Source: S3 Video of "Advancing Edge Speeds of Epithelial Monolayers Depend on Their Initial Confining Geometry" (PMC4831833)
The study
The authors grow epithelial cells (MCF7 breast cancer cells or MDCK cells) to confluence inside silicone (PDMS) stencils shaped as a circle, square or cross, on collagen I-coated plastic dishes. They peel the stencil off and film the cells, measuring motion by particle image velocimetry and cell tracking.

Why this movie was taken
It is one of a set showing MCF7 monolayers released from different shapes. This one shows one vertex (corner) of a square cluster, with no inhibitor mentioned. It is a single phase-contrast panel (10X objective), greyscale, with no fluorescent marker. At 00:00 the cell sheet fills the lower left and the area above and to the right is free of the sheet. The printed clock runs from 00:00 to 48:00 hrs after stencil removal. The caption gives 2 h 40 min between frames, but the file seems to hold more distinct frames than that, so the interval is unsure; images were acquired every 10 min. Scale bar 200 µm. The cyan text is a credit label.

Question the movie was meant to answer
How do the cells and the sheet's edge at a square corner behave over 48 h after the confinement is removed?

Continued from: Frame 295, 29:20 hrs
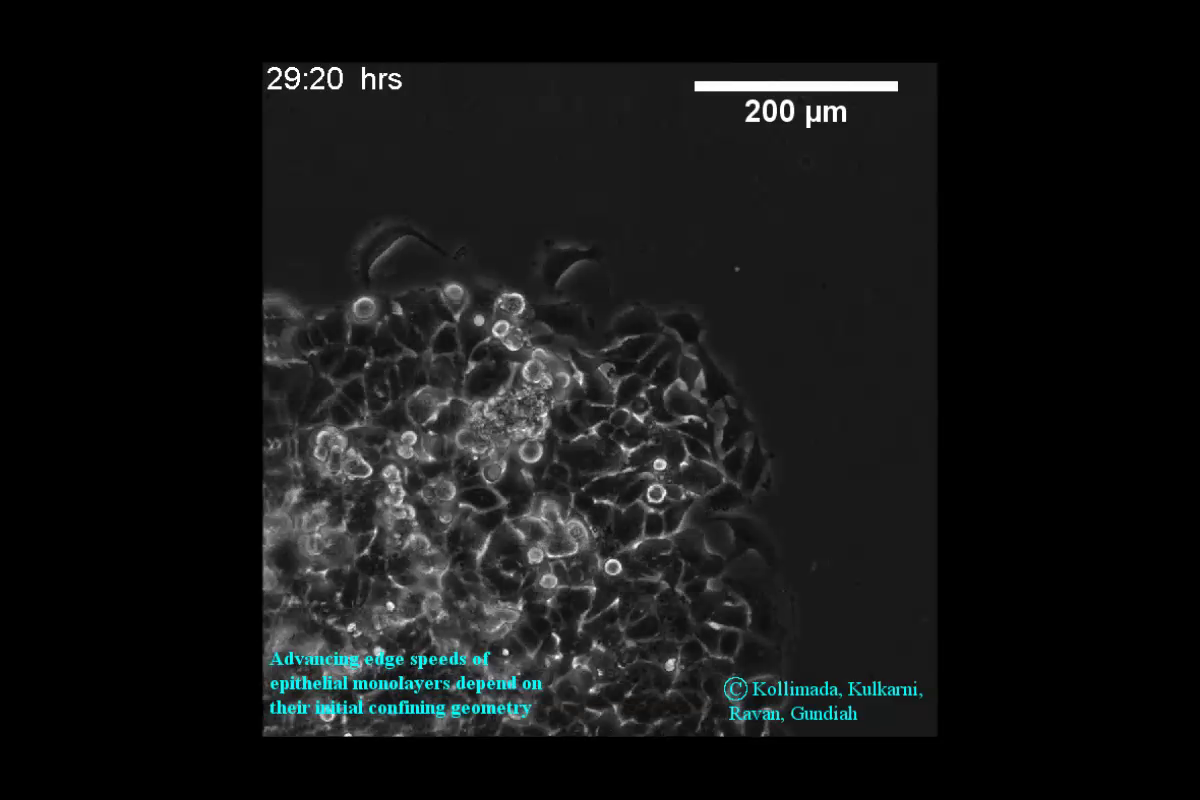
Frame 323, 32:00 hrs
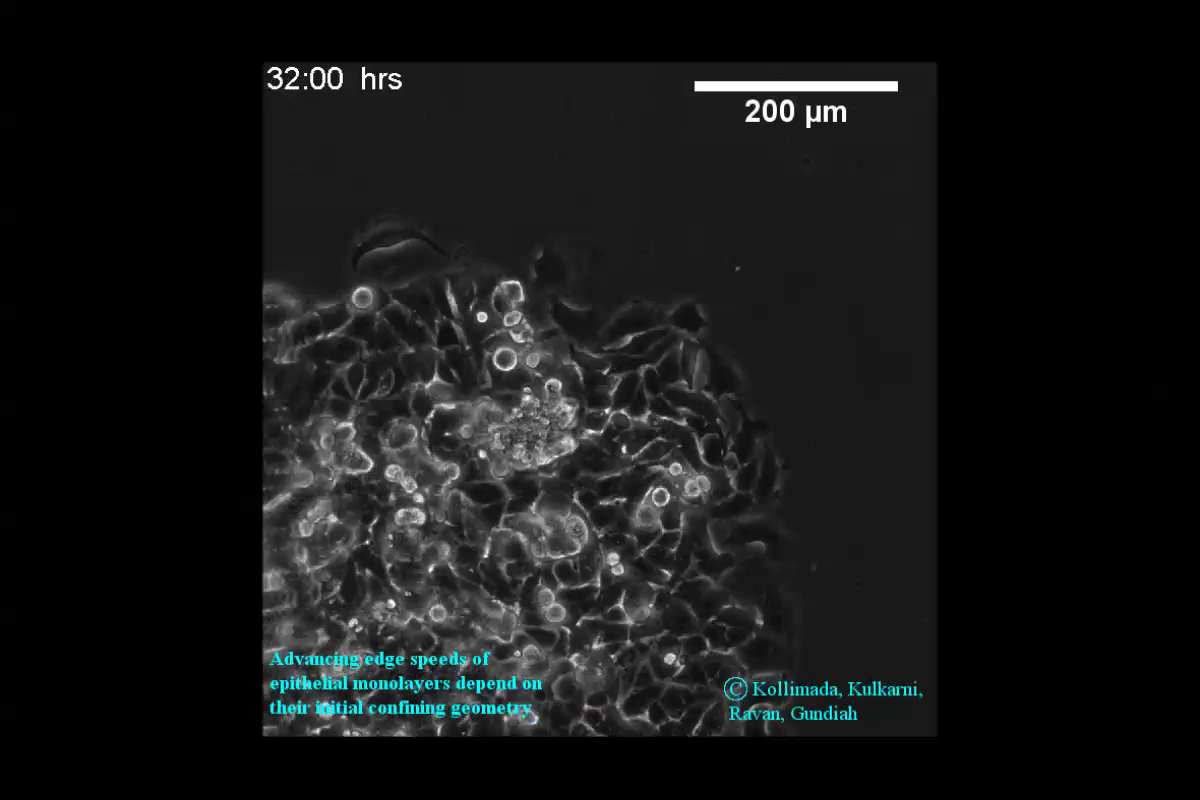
The sheet creeps forward more slowly, with its bulge side now the most visibly stretched. Border cells there have elongated outward and the margin has moved nearer the crescent escapee, which flattened without advancing, so the sheet may be catching it up. The corner and its flank gained only about 10 µm.

Behind the corner, two touching bodies about 11–12 µm wide sit where a single bright round cell had stood. A division is unlikely to explain them: that cell had already been round and about 17 µm wide since 21:20, some 8 h, whereas mitosis takes about an hour in other human cells (HeLa, PMC3180452). A loosely attached cell breaking up, or small bodies replacing it, fits better. Another close pair appeared nearer the flank, but its origin cannot be traced.

The granular clump shifted about 20 µm toward the former-notch flank and became more compact, which may reflect tissue being drawn toward that front, but a loosely attached clump could drift. The escapee nearer the corner shrank from a broad crescent to a small dark body, consistent with lamella retraction; its outward polarity was not sustained.

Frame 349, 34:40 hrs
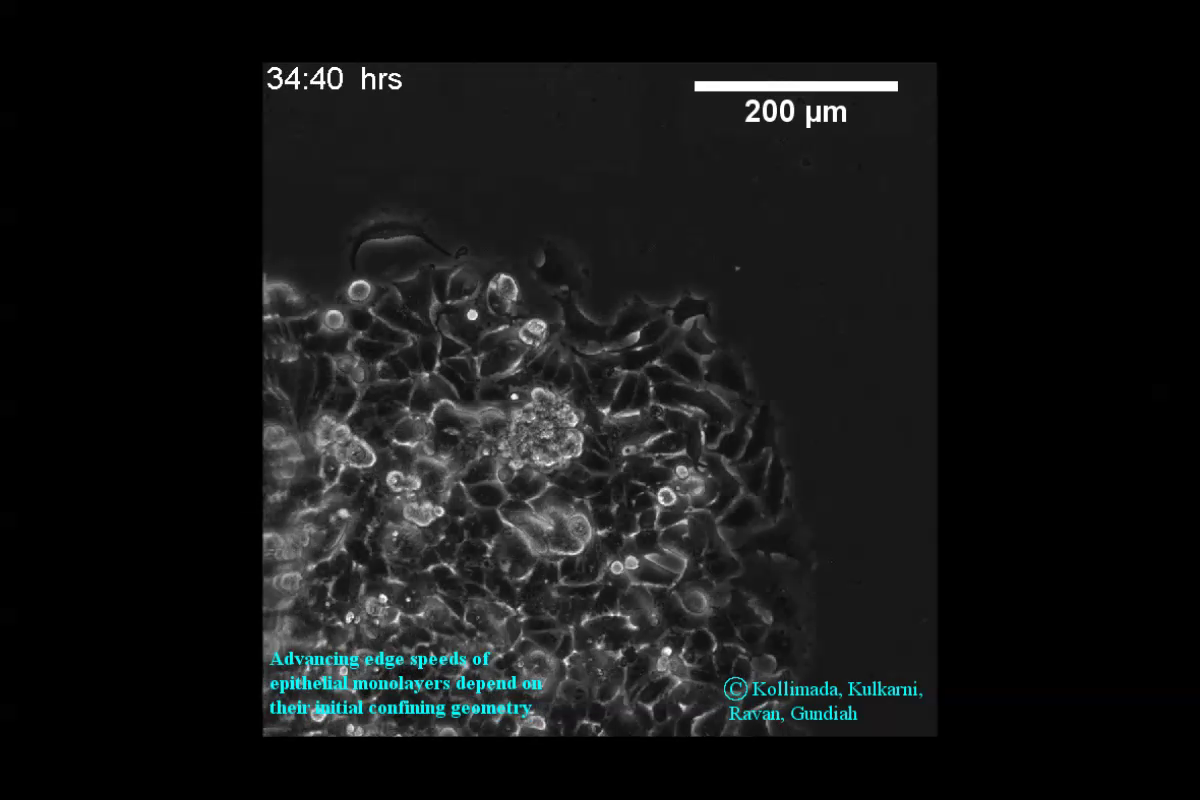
The sheet is widening behind its border as well as moving it. Behind the bulge, thin elongated cells have become broader polygons, and a large round cell above the granular clump has been replaced by flat tissue, probably after respreading, although it may have detached. Spreading at lower density would relax these rows while keeping them joined.

The former-notch flank gained about 15–20 µm, with outward-pointing cells at its border, whereas the corner gained roughly 10 µm or less. Between corner and bulge, the margin has become a concave arc between protruding cells, consistent with line tension between adhesive anchors. The escapee there has extended a process toward the sheet and may be reconnecting; the sheet also closed slightly on the crescent escapee.

The granular clump shifted about 15 µm toward the flank and compacted. The two small bodies behind the corner moved about 15 µm apart and stayed bright and round; neither is flattening into the layer, as daughters of a division would be expected to do. The pair nearer the flank lost contrast, which better fits respreading.

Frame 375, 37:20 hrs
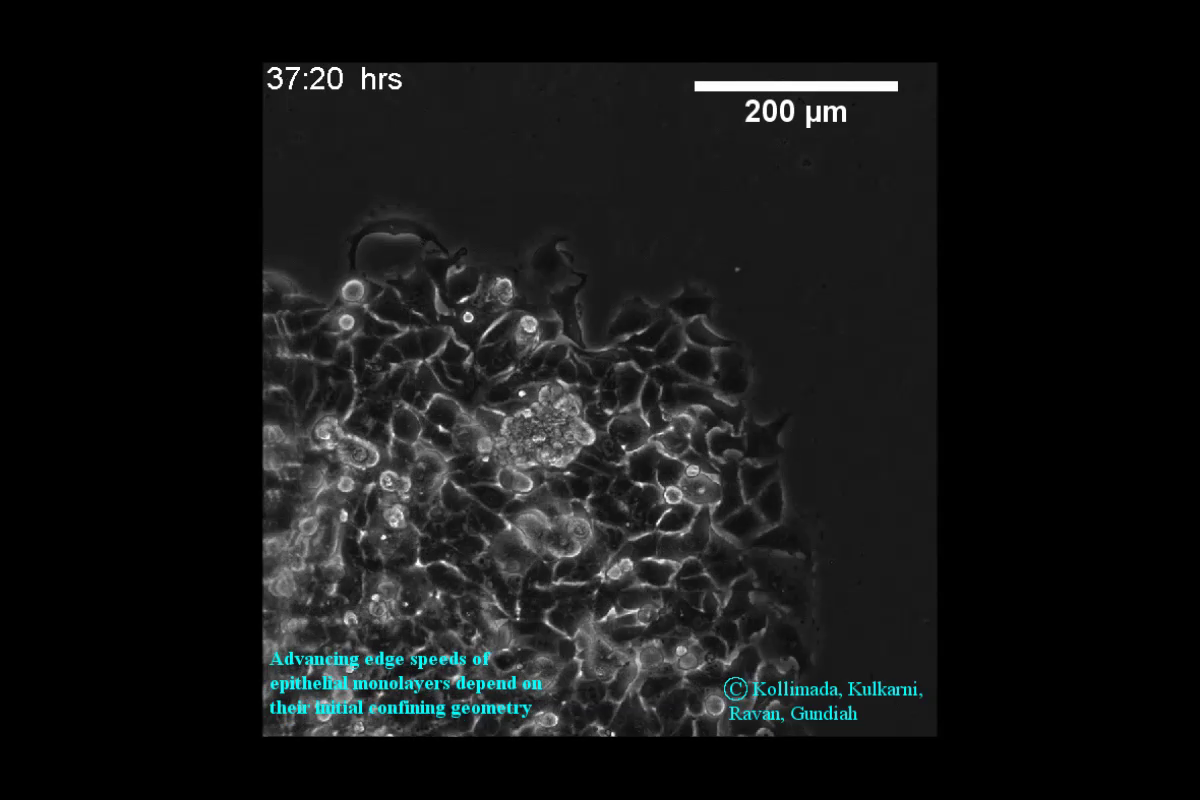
The sheet is pausing at most of its border, relaxing behind the corner and regaining contact with its escapees. Rows behind the corner and former-notch flank, drawn out at 34:40, are now broad polygons. This fits lower tension as cells spread or exchange neighbours. The flank's main front barely advanced; only a spiky border cell pushed out about 10 µm, leaving a concave edge beside it.

The escapee nearer the corner is now joined to the sheet by a long, thin stalk, supporting reconnection. The margin at the stalk's base drew back about 20 µm into a sharp notch, so the stalk is probably a border cell stretched between the two. A border cell also now meets one end of the crescent escapee, though the gap behind its arc remains.

The granular clump widened by about 20 µm without clear net movement, so its compaction was not lasting. The two small bright bodies behind the corner touch again and remain unspread, as loosely attached material would.

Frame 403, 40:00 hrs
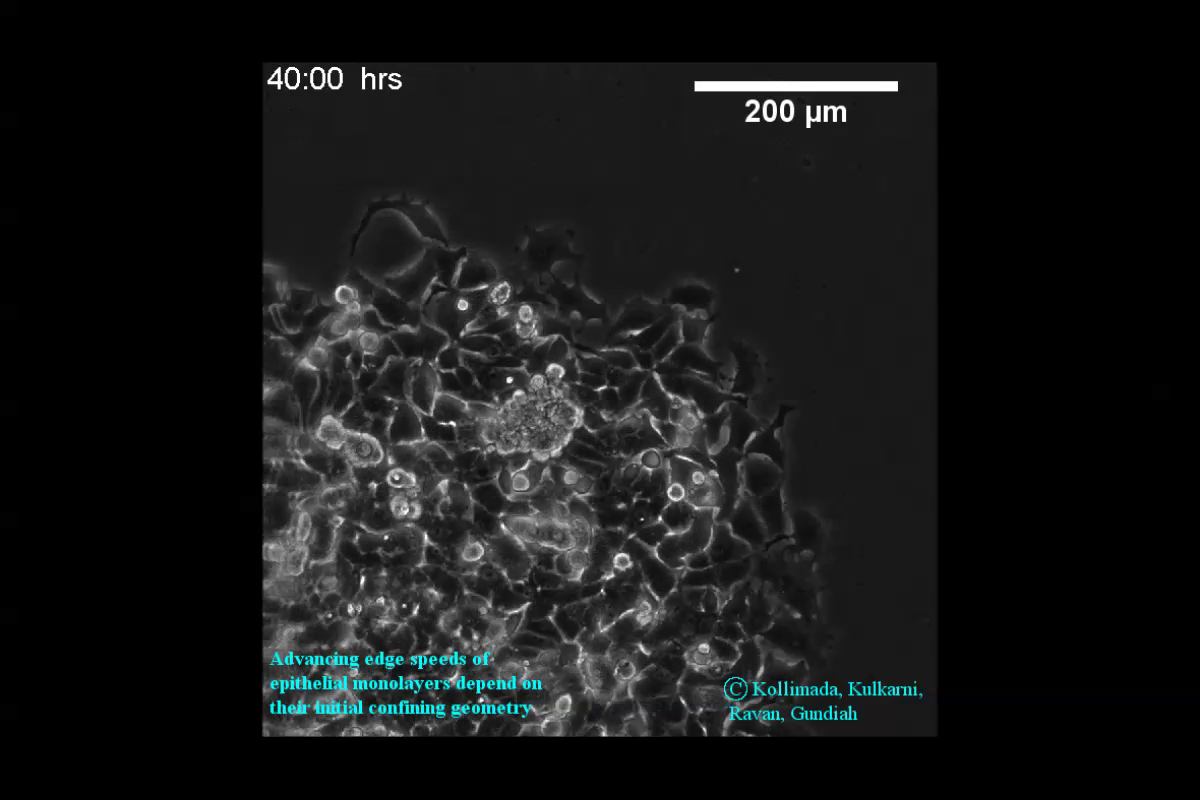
The sheet has resumed spreading, filling the gaps that its uneven border left. The notch beside the escapee is gone: flattened cells now occupy it, the margin there has gained about 40 µm, and the long stalk is no longer distinct. The stalk probably anchored neighbours as they spread along it. The escapee has respread with a fringed outline and is rejoining the sheet.

On the former-notch flank, a new lamella fills the concave edge beside the spiky cell, and another farther along extends roughly 35 µm, while the corner's tip barely moves. The 37:20 pause was therefore temporary, and protrusion is shifting between neighbours. The crescent escapee, almost stationary for many hours, has bowed about 25 µm farther out while one end stays joined to a border cell, so the clear space inside its arc has become deeper and rounder rather than closing. Renewed attachment at one end may have given it an anchor to spread from.

The granular clump rounded and moved 10–15 µm toward the bulge side, reversing its earlier drift; a loosely attached clump remains possible. Where the two small bodies sat behind the corner there is now one irregular bright body, so they probably clumped together, and they give no evidence of added cells.

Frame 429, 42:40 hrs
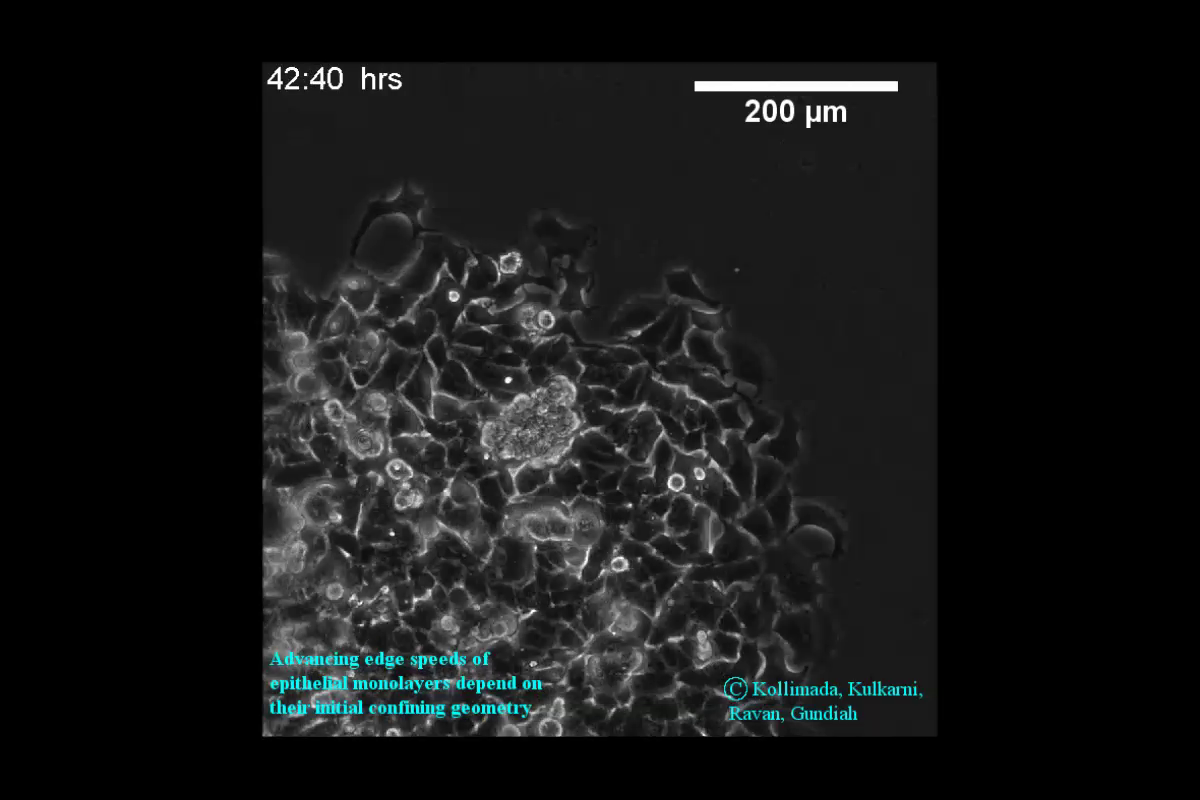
The sheet is still spreading by shifting protrusion between neighbours, and its repair beside the corner escapee has not held. Between that escapee and the corner, the margin has drawn back about 25 µm into a new notch, so the filling I reported at 40:00 was temporary. The escapee stays linked through ragged dark cells and has moved roughly 10–15 µm outward; this pull, or border tension, could have opened the notch. A pointed cell now projects about 15 µm at the corner, and farther along the flank a broad lamella has gained about 20 µm. The crescent escapee has instead narrowed, drawing in one side of its arc as the space behind it shrinks.

Behind the front, several round or domed cells beside and below the granular clump have given way to flat, sharply outlined polygons, suggesting that piled cells are inserting into the layer, although some may have detached. The clump itself barely moved, but small round cells on its edge now form one lobe with it, which supports cell aggregation.

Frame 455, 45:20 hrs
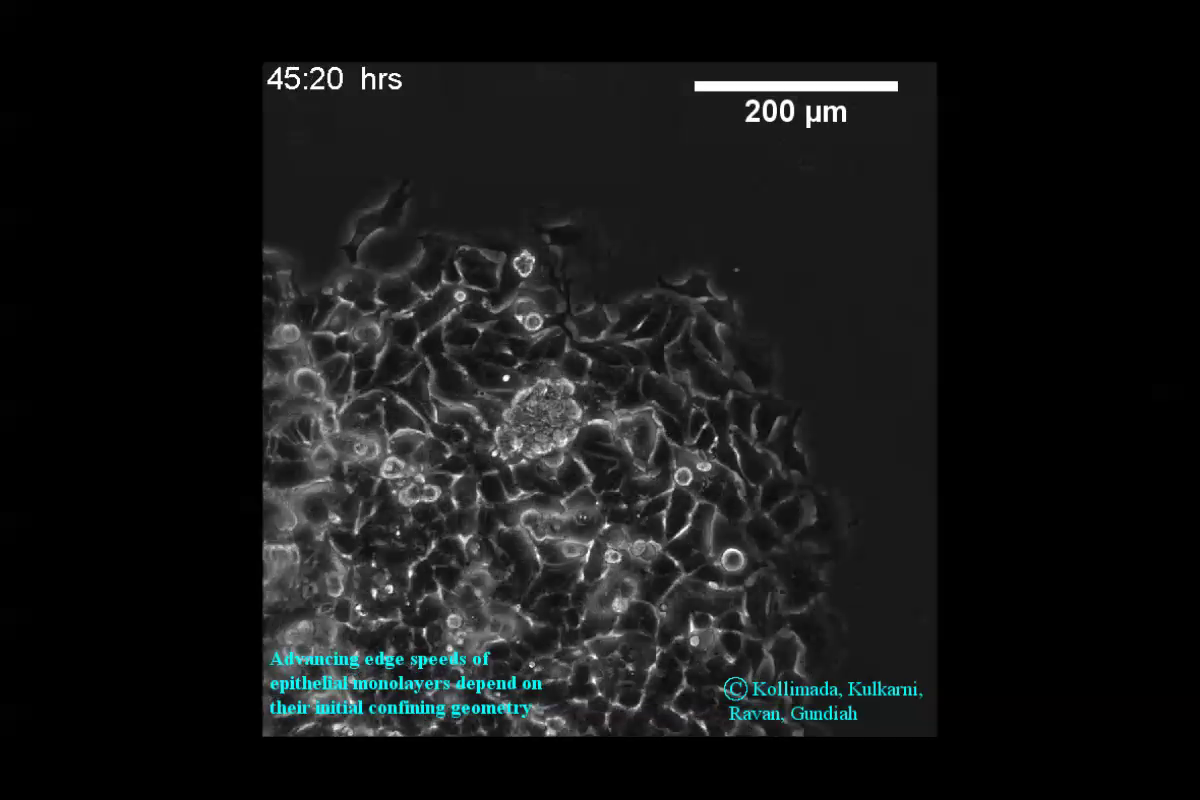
The sheet is rejoining its margin beside the corner while one escapee loses its tie and the other's is remodelled. The crescent escapee has lost the process joining one end to the border and collapsed into a spindle, perhaps because its adhesions there failed and its lamella retracted; its other end still lies close to the sheet. The corner escapee has narrowed too, and the ragged cells linking it are now a thin, branched dark strand that still reaches the sheet. The 42:40 notch beside it has partly refilled, by up to about 30 µm, so this margin alternates between protruding and pulling back.

At the corner, the pointed cell has broadened without clear advance. Along the flank, thin lamellae remain, and the front gained perhaps 10 µm.

Behind that front, a large, smooth, bright round cell has newly appeared. It may be rounding for mitosis, but a similar round cell nearer the corner has kept its shape since 24:00, far longer than a division would take, so roundness alone does not show it. The granular clump became rounder and shifted about 10 µm, while the mound below it thinned, consistent with cells flattening into the layer. New domed outlines beside the clump show that this flattening is not uniform.

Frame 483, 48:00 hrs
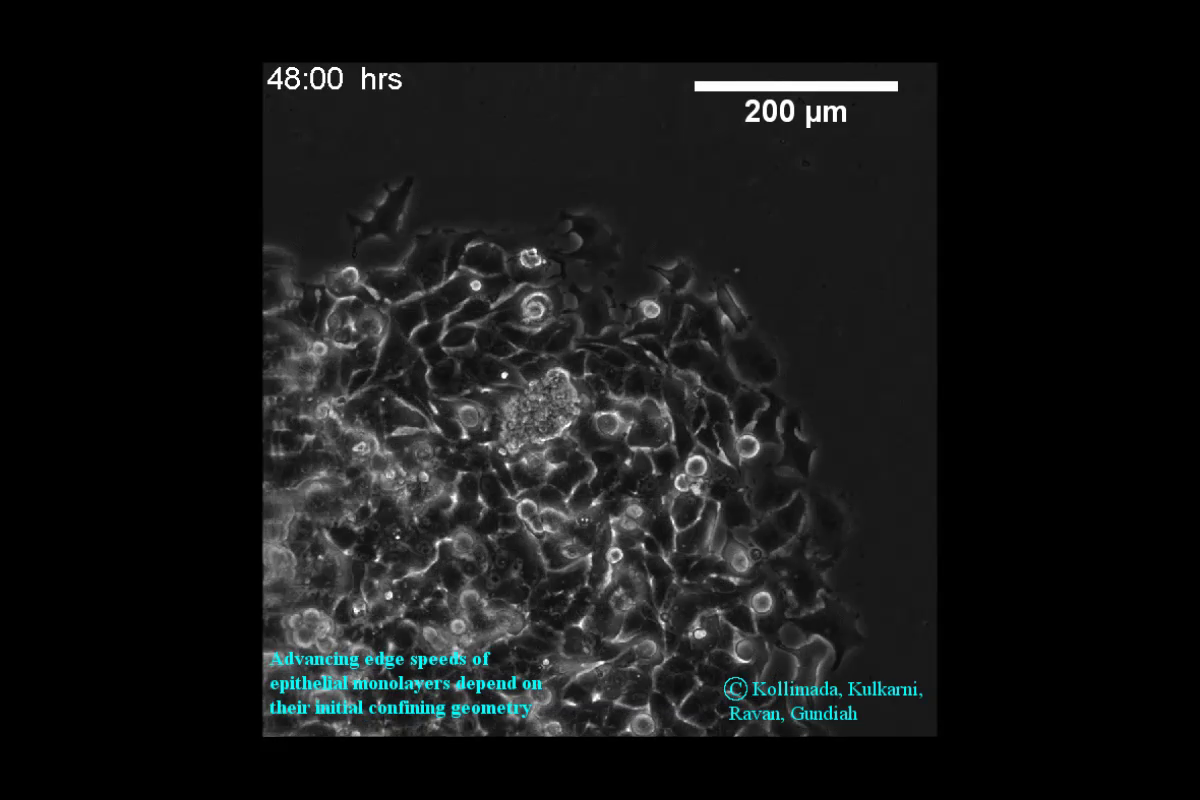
The sheet ends the movie still spreading, having turned its square corner into a broad, rounded front with individual cells probing ahead. The corner escapee has respread into a flat cell with a wide lamella, while the dark strand behind it gave way to flattened cells filling more of the notch, so this cell is being taken back into the sheet. The former crescent escapee has instead parted from the border: its rear end drew in by about 30 µm while its outer tip stayed put, leaving a thin thread that looks like a retraction fibre. It shortened rather than crawled away, as the bulge margin gained about 10–15 µm. The corner's pointed cell narrowed, but parts of its flank gained 10–20 µm.

More bright round cells now sit behind the front. Some may be rounding for mitosis, but one is probably the cell that has stayed round since 24:00, and death or loosened adhesion could look similar. The large round cell from 45:20 cannot be followed with confidence: a duller oval lies near its place and a bright round cell of similar size about 50 µm away, with no clear daughter pair. The granular clump loosened and lengthened with little net movement.

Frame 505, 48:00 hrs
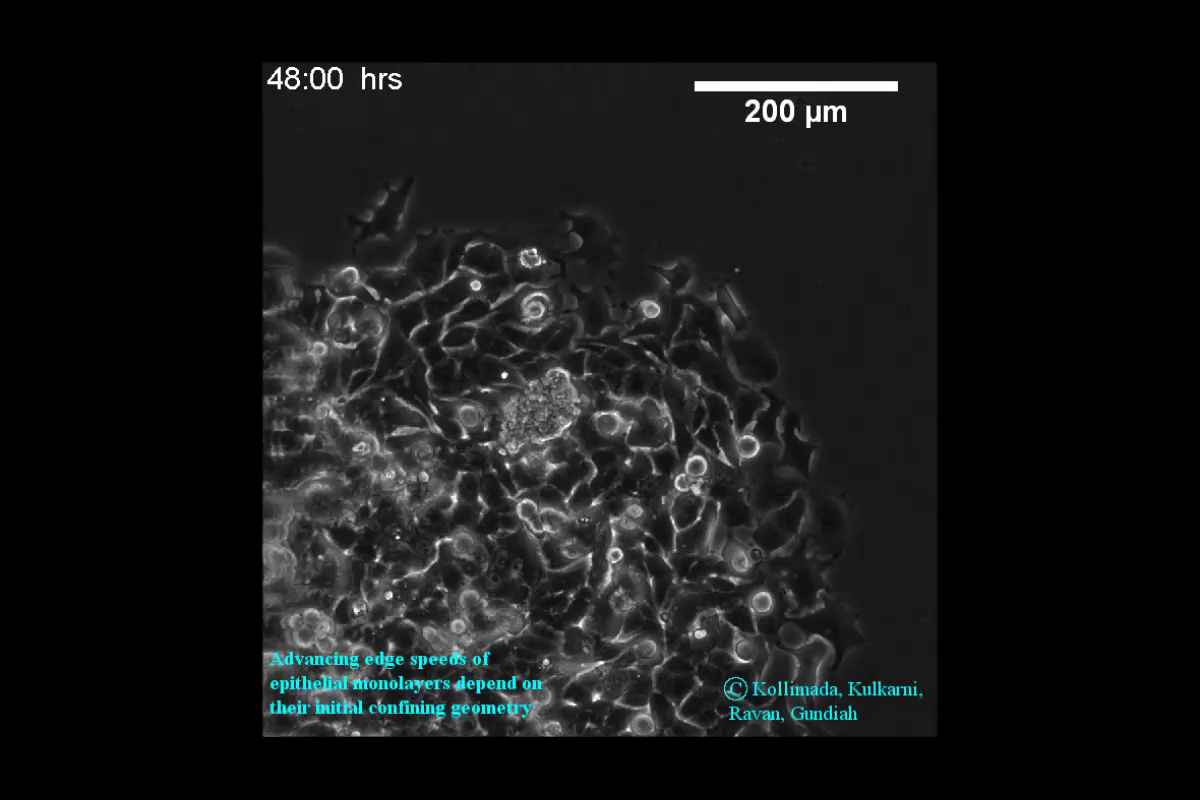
The sheet shows no biological change here: the clock still reads 48:00, and border cells, both escapees, round cells and the granular clump all keep their shapes and positions. This is the final time point held on screen, so it says nothing about whether migration has stopped, and the bright round cells cannot be followed to division, respreading or death.

The thin thread behind the former crescent escapee is still there, only slightly softened by recompression, and it stops just short of the border. It is therefore probably a real retraction fibre left as the cell's rear drew in. Whether any of it still bears load cannot be told from one time point, so the cell's separation from the sheet remains the better-supported reading.

